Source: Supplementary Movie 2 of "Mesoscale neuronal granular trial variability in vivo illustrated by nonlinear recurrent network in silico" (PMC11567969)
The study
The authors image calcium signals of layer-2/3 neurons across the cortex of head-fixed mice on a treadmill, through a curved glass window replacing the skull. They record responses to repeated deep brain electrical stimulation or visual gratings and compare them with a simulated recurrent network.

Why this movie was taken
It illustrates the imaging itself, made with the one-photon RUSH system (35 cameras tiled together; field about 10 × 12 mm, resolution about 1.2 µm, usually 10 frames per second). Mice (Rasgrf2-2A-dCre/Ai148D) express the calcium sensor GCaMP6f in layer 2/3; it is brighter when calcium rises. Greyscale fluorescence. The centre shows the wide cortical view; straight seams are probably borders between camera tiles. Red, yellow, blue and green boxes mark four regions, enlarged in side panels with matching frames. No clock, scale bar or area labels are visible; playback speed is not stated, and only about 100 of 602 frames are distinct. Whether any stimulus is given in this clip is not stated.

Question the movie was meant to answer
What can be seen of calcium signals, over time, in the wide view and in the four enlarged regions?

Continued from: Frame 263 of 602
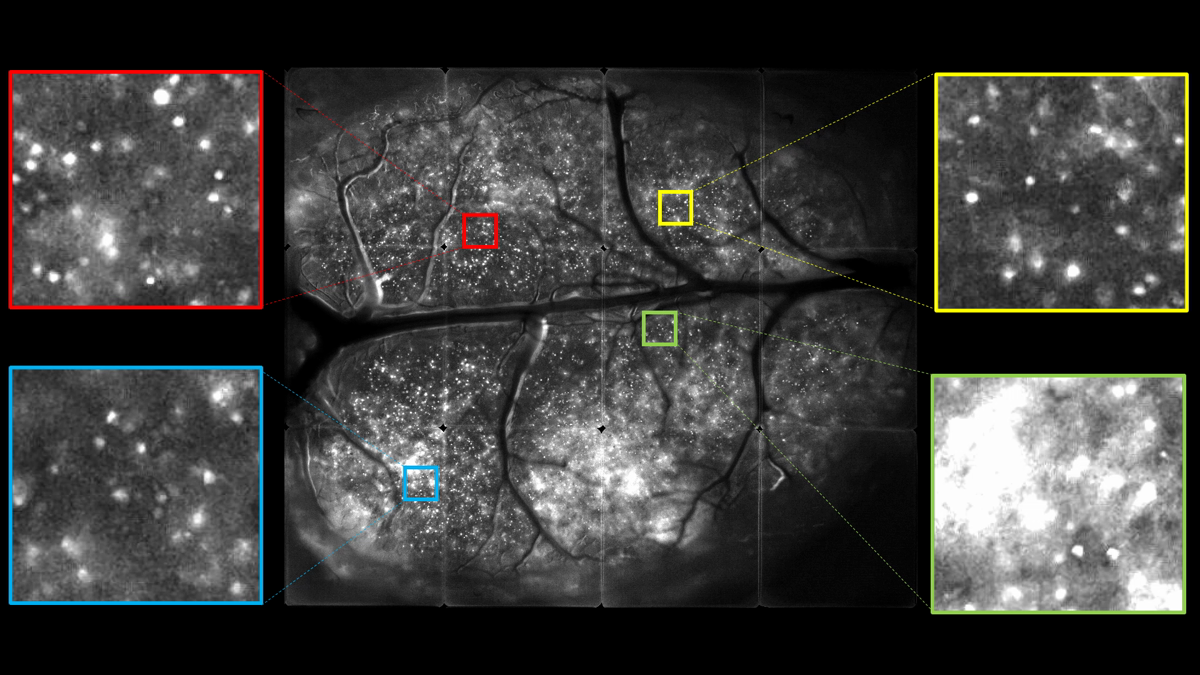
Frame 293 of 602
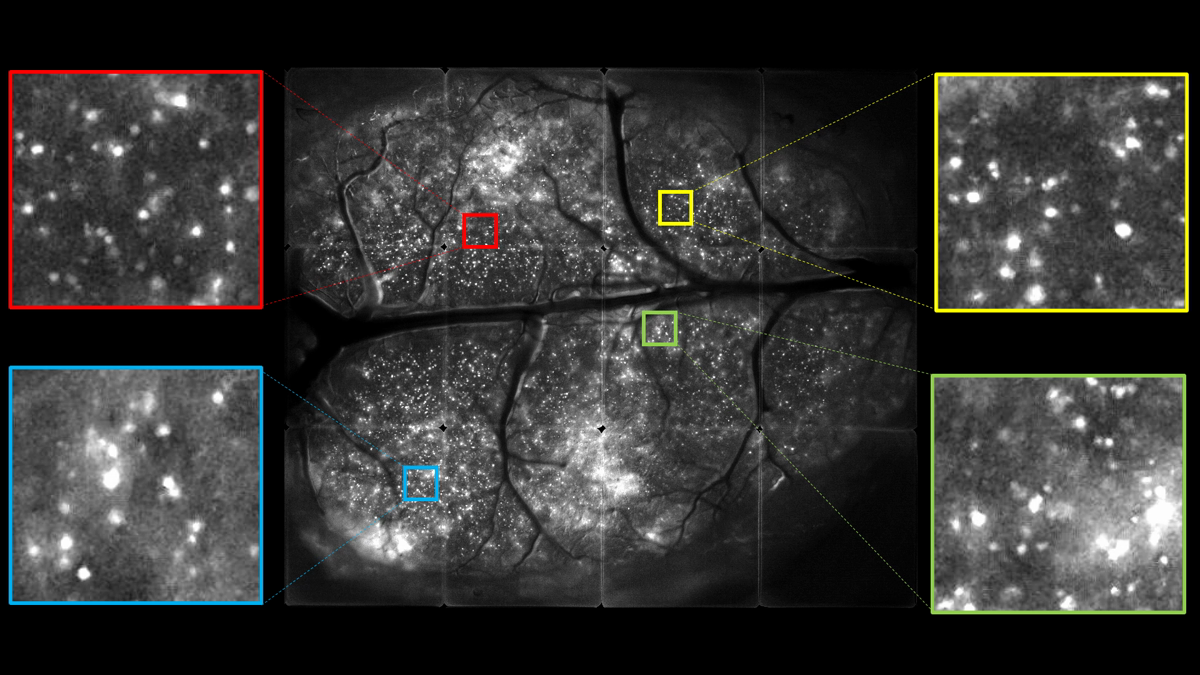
The two lateral sites come on together again and then part ways, while activity returns to posterior-lateral cortex. By frame 269 the partner site lights up broadly alongside an intense probable somatosensory core; frame 273 repeats that image. By frame 278 both have collapsed, leaving a small partner core, while haze spreads around the blue box. The somatosensory territory then re-ignites more strongly than its partner at frame 283. By frame 293 it has shrunk to a patchy core, while compact groups glow at the partner site and lateral to the blue box, and the tissue at the green box, beside the midline, has begun to brighten. Shared drive probably starts such episodes, and local recurrence and inhibition set each site's course.

In the blue-box tissue, several cells keep their positions from frame 278 to 288 while the haze moves around them: it fades on the posterior side, then at the centre, before a flare appears at the anterior edge by frame 288. This suggests separate local groups active in turn. A continuous wave is not resolved, because each step falls between images, and changing input to neighbouring groups would look the same.

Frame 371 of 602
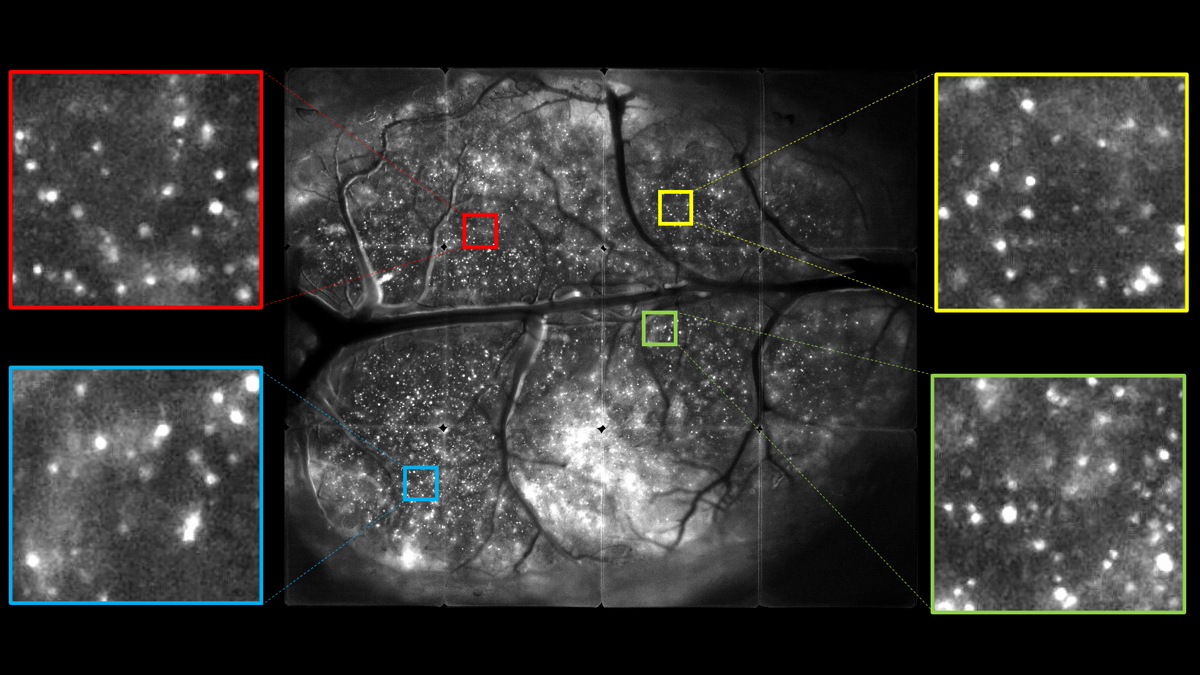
Lateral cortex passes through repeated multi-site activations, a lull and then a lopsided flare. At frame 306, activity is diffuse across posterior cortex in the hemisphere with the red box, and a local haze peaks at the green box. By frame 319, three territories are active together: the probable somatosensory core, its compact partner, and posterior-lateral cortex lateral to the blue box. At frame 323 the first two strengthen as a pair. By frame 332 the partner's glow has spread and weakened and posterior-lateral activity is concentrated farther forward; by frame 345 all three are subdued. At frame 347 the somatosensory territory and its partner re-ignite together. The partner fades by frame 353, while the somatosensory side stays active and reaches its strongest level since the lull at frame 371. Shared drive probably recruits the pair, but one-sided input or local recurrence probably sustains this last flare.

At the green box, a small group of cells is large and bright at frames 319 to 332, shrinks to one small bright soma at frame 345, and is large again at frames 365 and 371. Neighbours probably join and leave around a cell that is active more often. In the blue-box tissue, spots and haze change almost completely between images, so local turnover is fast there.

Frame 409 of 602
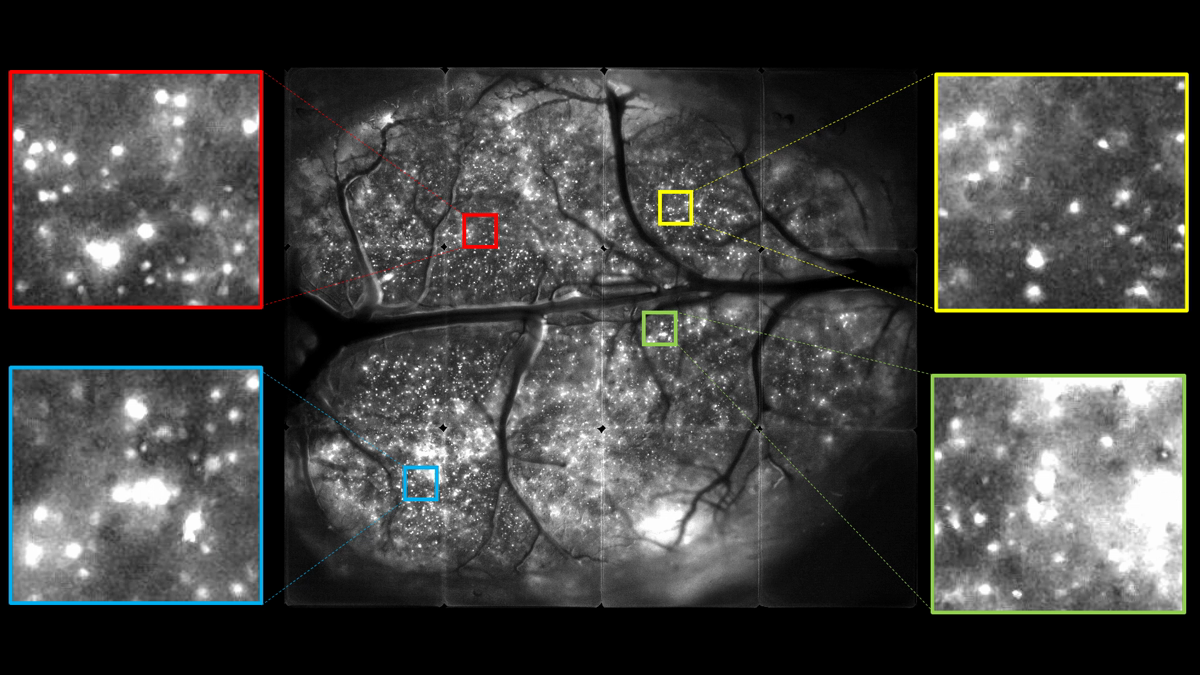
The strong one-sided drive to the probable somatosensory territory ends, and activity passes to posterior-lateral cortex and then splits among smaller sites. The territory is intense to frame 384, joined moderately by its partner site from frame 377. At frame 383 anterior cortex on both sides brightens too, including cells at the yellow box, so the last part of this episode reaches probable motor areas. By frame 390 the somatosensory glow has collapsed into scattered bright somata, and neurons lateral to the blue box are strongly active. They stay bright at frame 396 and weaken by 403. At frame 409 activity gathers around and medial to that box, and a compact new patch lights up at the lateral edge of the somatosensory territory. Changing input plus local inhibition probably drives this handover; no continuous wave is resolved between the sites.

In the blue-box tissue, one group at the anterior edge of the enlarged field stays bright from frame 390 and grows into intense haze by 409, as would happen if recurrently connected neighbours were recruited, although new input to the same patch fits equally. The green-box tissue beside the midline stays dim at frame 390, while posterior-lateral cortex in the same hemisphere is strongly active.

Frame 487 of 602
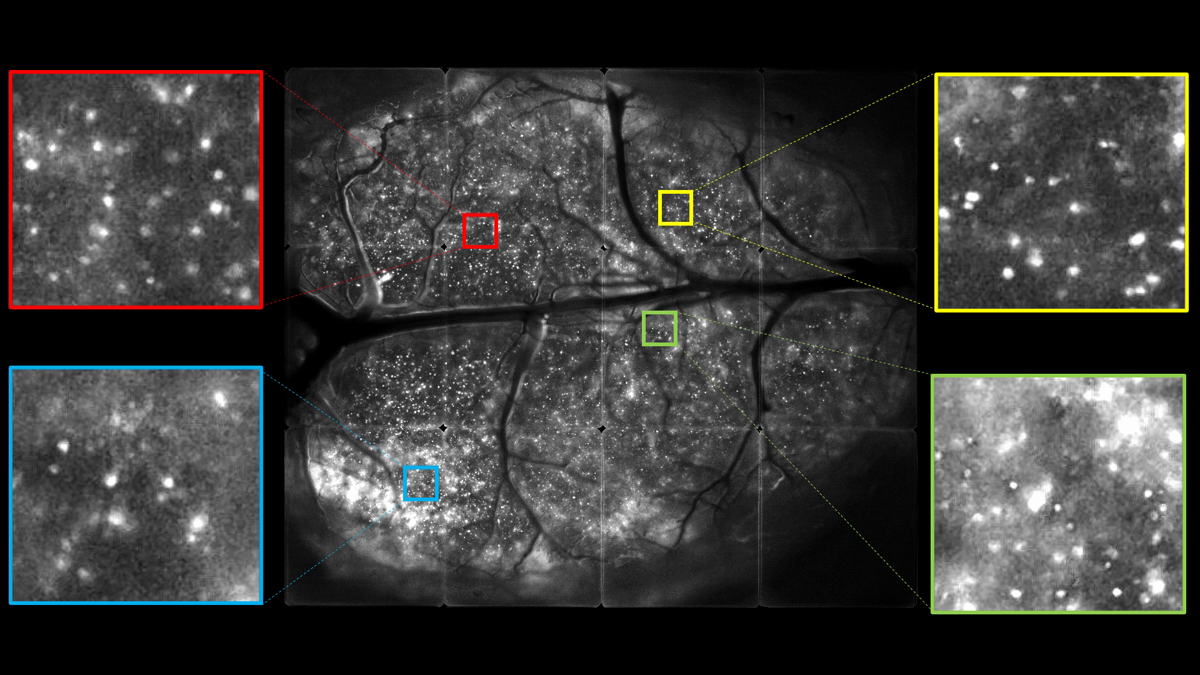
Activity crosses to the hemisphere with the red box, sweeps into medial cortex, then returns to posterior-lateral cortex beside the blue box. By frame 422 the opposite hemisphere is bright from its posterior-lateral edge to the partner site, while the lateral patch seen at frame 409 has gone. At frame 427 tissue around the red box and close to the midline on both sides lights up, at up to nearly twice its usual brightness, so these medial areas, often quiet in earlier episodes, can be strongly recruited. The glow then contracts to a compact group posterior to the red box, still seen at frames 435 and 448, as the somatosensory territory re-engages moderately. After a quieter frame 461, the cluster lateral to the blue box flares at frame 463. At frame 469 it is joined by the partner site and by anterior, probably motor, patches on both sides. By frame 487 most have faded, but that cluster is still bright.

The anterior recruitment suggests a broad input, perhaps tied to movement, though none is shown. The cluster's return supports stable local wiring or repeated input.

In the blue-box tissue, a saturated group at frame 422 shrinks to a small core at the same position by 435, consistent with neuropil and neighbours falling silent before a few cells.

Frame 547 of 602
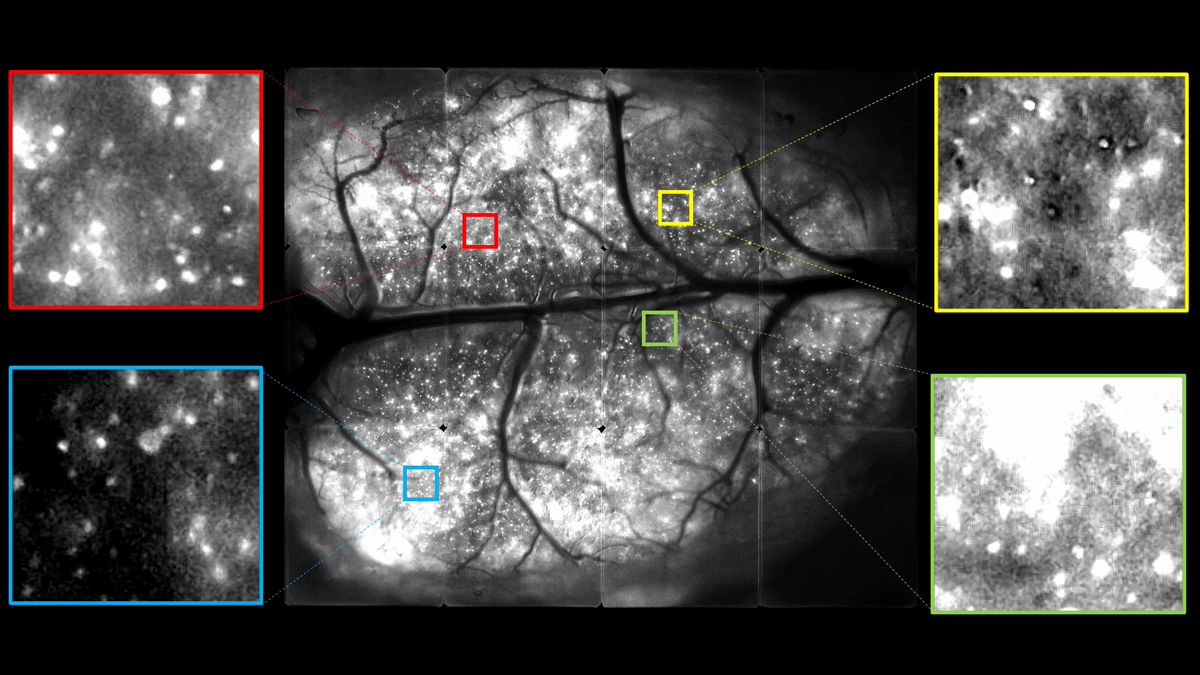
The cortex hands activity between sites, falls quieter, then enters one of the broadest two-sided activations so far. The cluster lateral to the blue box weakens by frame 497 as activity turns diffuse. At frame 505 the tissue in and around that box glows strongly, and by frame 511 activity has moved to an intense probable somatosensory core with a smaller partner patch. After a lull at frame 527, the somatosensory territory re-ignites largely alone at frame 537. At frame 541 the partner side joins, and by 547 posterior-lateral cortex is intense too, with anterior recruitment on both sides, while tissue beside the midline rises less.

Shared arousal or movement-related drive probably recruits both hemispheres, perhaps aided by callosal coupling. The stepwise build-up, somatosensory then partner then posterior-lateral, would also fit spread through the network, but separate inputs are not excluded. Posterior vessels lose their bright edges from frame 541, and dark spots appear beside cells in the panel showing the red-box tissue, so slight brain movement or processing may add to the change.

At the green box, one neuron stays bright through most images from frame 487 to 537, then dims at 541 just as the wide activation begins, while neighbours come and go. Its panel turns nearly black at 547 although the tissue hardly changes, so that is rescaling.

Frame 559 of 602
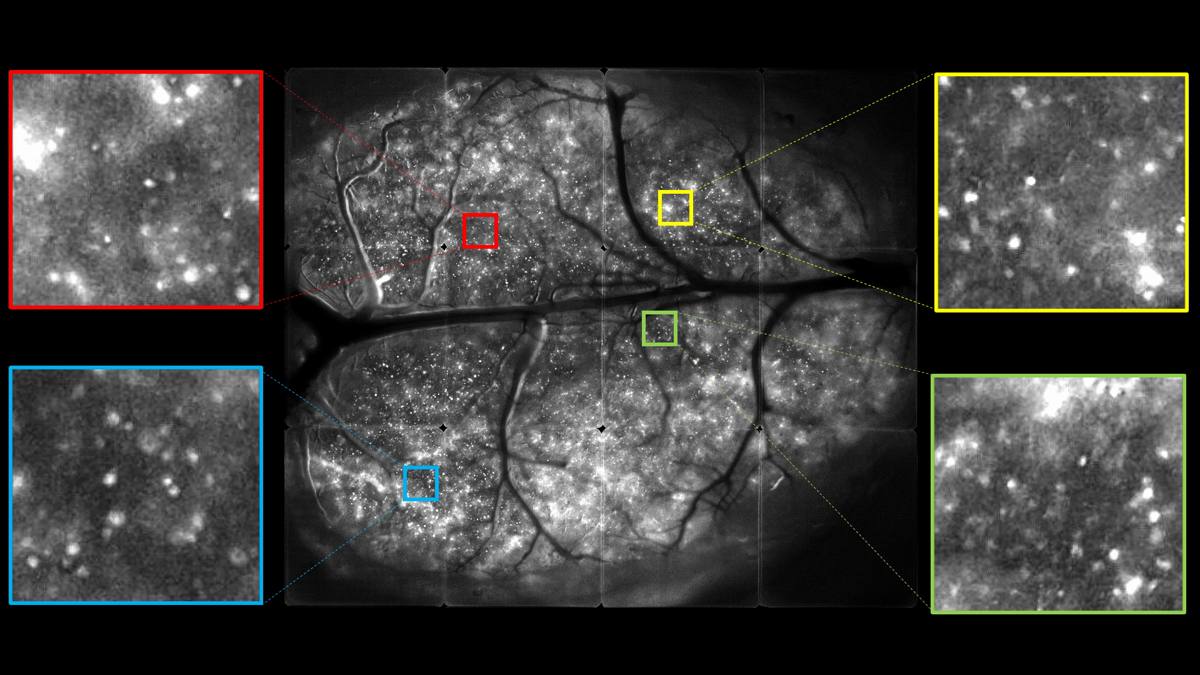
The broad two-sided activation breaks down in stages, with posterior-lateral cortex the last site to remain strongly active. By frame 553 most lateral territory has dimmed on both sides. The neurons in and lateral to the blue box, however, grow even brighter and merge into one saturated glow, and the posterior-lateral edge of the opposite hemisphere also stays active. By frame 559 the glow has split into separate bright somata and the opposite edge has faded. The probable somatosensory territory keeps a diffuse, patchy glow, and cells around the yellow box stand out more. Shared drive has probably ended, with local recurrence or continued input briefly sustaining the posterior-lateral groups before inhibition or waning input quiets them.

Bright vessel edges return and the dark spots beside cells vanish, consistent with a brief brain shift or processing effect around frame 547. A compact cluster in the red-box tissue keeps its position throughout, so those neurons probably outlast the wider episode. The blue-box tissue is at its most saturated at frame 553, so individual cells there cannot be separated until the haze clears. At the green box, the neuron that dimmed when the activation began is bright again at frame 553, as if it were suppressed or lacked input during the wide event.

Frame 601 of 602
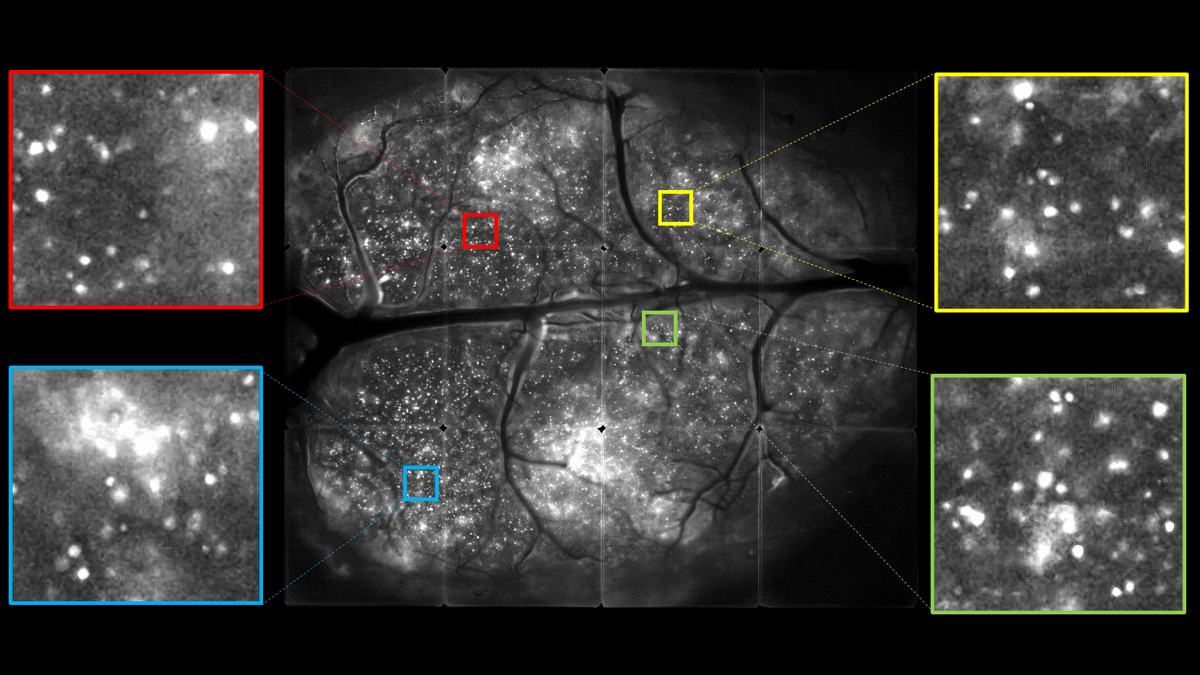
The paired lateral sites run through two more episodes, ending the clip still active. Cortex lateral to the red box flares broadly first, at frame 566; by frame 573 it has narrowed to a smaller patch as the probable somatosensory territory lights up intensely toward its lateral edge, together with cells at the yellow box and a strong local flare at the blue box. After a lull deepest at frame 587, the somatosensory core re-ignites at frame 594 with a compact partner patch. By frame 601 the core has contracted while the partner glows more widely. This alternation could reflect callosal relay, but separate inputs or local recovery from inhibition fit equally, and no wave between the sites is resolved.

In the blue-box tissue, haze clears after frame 594 while a bright cell and the group below it keep their positions, so those neurons probably stay active as neighbours and neuropil quiet. One neuron at the yellow box is bright at frames 573 and 580, faint at 587, then bright again from 594, consistent with one cell joining both episodes. In the very last frame the panel showing the green-box tissue jumps back to its first image, so that sudden haze is a playback repeat rather than activity.

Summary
Layer-2/3 pyramidal neurons combine thalamic, callosal and local input. Recurrent excitation can amplify that input and inhibition can limit it, while GCaMP6f reports the resulting calcium rises. Here activity kept moving among a few lateral sites: the probable somatosensory territory in the green-box hemisphere, a partner site across the midline, and posterior-lateral cortex near the blue box. Posterior-lateral cortex was bright at frame 1, and one-sided somatosensory activation followed by frame 15. Broad or paired activation appeared at frames 57, 147, 251, 323, 347 and 547, with quieter intervals such as 239–247, 341–345 and 583–587. Over the clip the two paired sites rose and fell together only in part (correlation about 0.5), and the somatosensory territory was nearly independent of posterior-lateral cortex (about 0.1). Medial cortex usually changed less but lit up strongly at frame 427, and anterior cortex joined at 383, 469 and 547. Shared drive probably recruits both sides, while local circuits shape how long each lasts. No stimulus or behaviour is shown here. In the study's companion recording, summed neuronal activity rises with running (correlation about 0.6), so movement or arousal is a likely drive. Without a clock, real durations are unknown.

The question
Largely answered. The wide view shows calcium signals rising and falling regionally, sometimes on one side (frames 187, 371) and sometimes on both (57, 251, 547), with separate somata emerging as haze clears (69, 239, 559). The enlargements show single cells appearing, vanishing and returning at fixed positions within haze that varies. They run in step with the wide view, but appear exchanged within each row: the panel outlined red shows the yellow-box tissue and the reverse, and the panel outlined blue shows the green-box tissue and the reverse. Read this way, regional flares and cell-scale changes agree, as at the yellow box at 251 and the blue box at 263 and 553. Contrast is rescaled in some panel images, and the final image of the green-box tissue repeats its first. Firing rates, causes and propagation remain unresolved.

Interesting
Paired lateral sites activate together but separate afterwards (frames 251, 269–283, 347–371), and sometimes alternate (177–221). This could mean common or callosal recruitment followed by local control; in other mice bilateral activity is probably partly callosal (PMC6510533). The partial pairing is fairly certain, its mechanism is not. Silencing one side or callosal axons, with faster imaging and recorded movement, would test it.

A cluster lateral to the blue box recurs at frames 63, 141, 227, 390, 463 and 487, suggesting a stable local assembly or repeated input. At 263 a different group, medial to the box, was active. I am confident about the sites, but not that the same neurons return. Tracking registered cells in raw data, and mapping visual and auditory responses, would test this.

One neuron at the green box is bright at frames 165–189, dim at 195–221, bright again from 227, and dims at 541 as a two-sided activation begins. It probably joins some network states and not others. Confidence is moderate, because scattered light and contrast scaling affect single cells. Two-photon imaging of the same cells, with neuropil subtraction and shuffled controls, would test it.

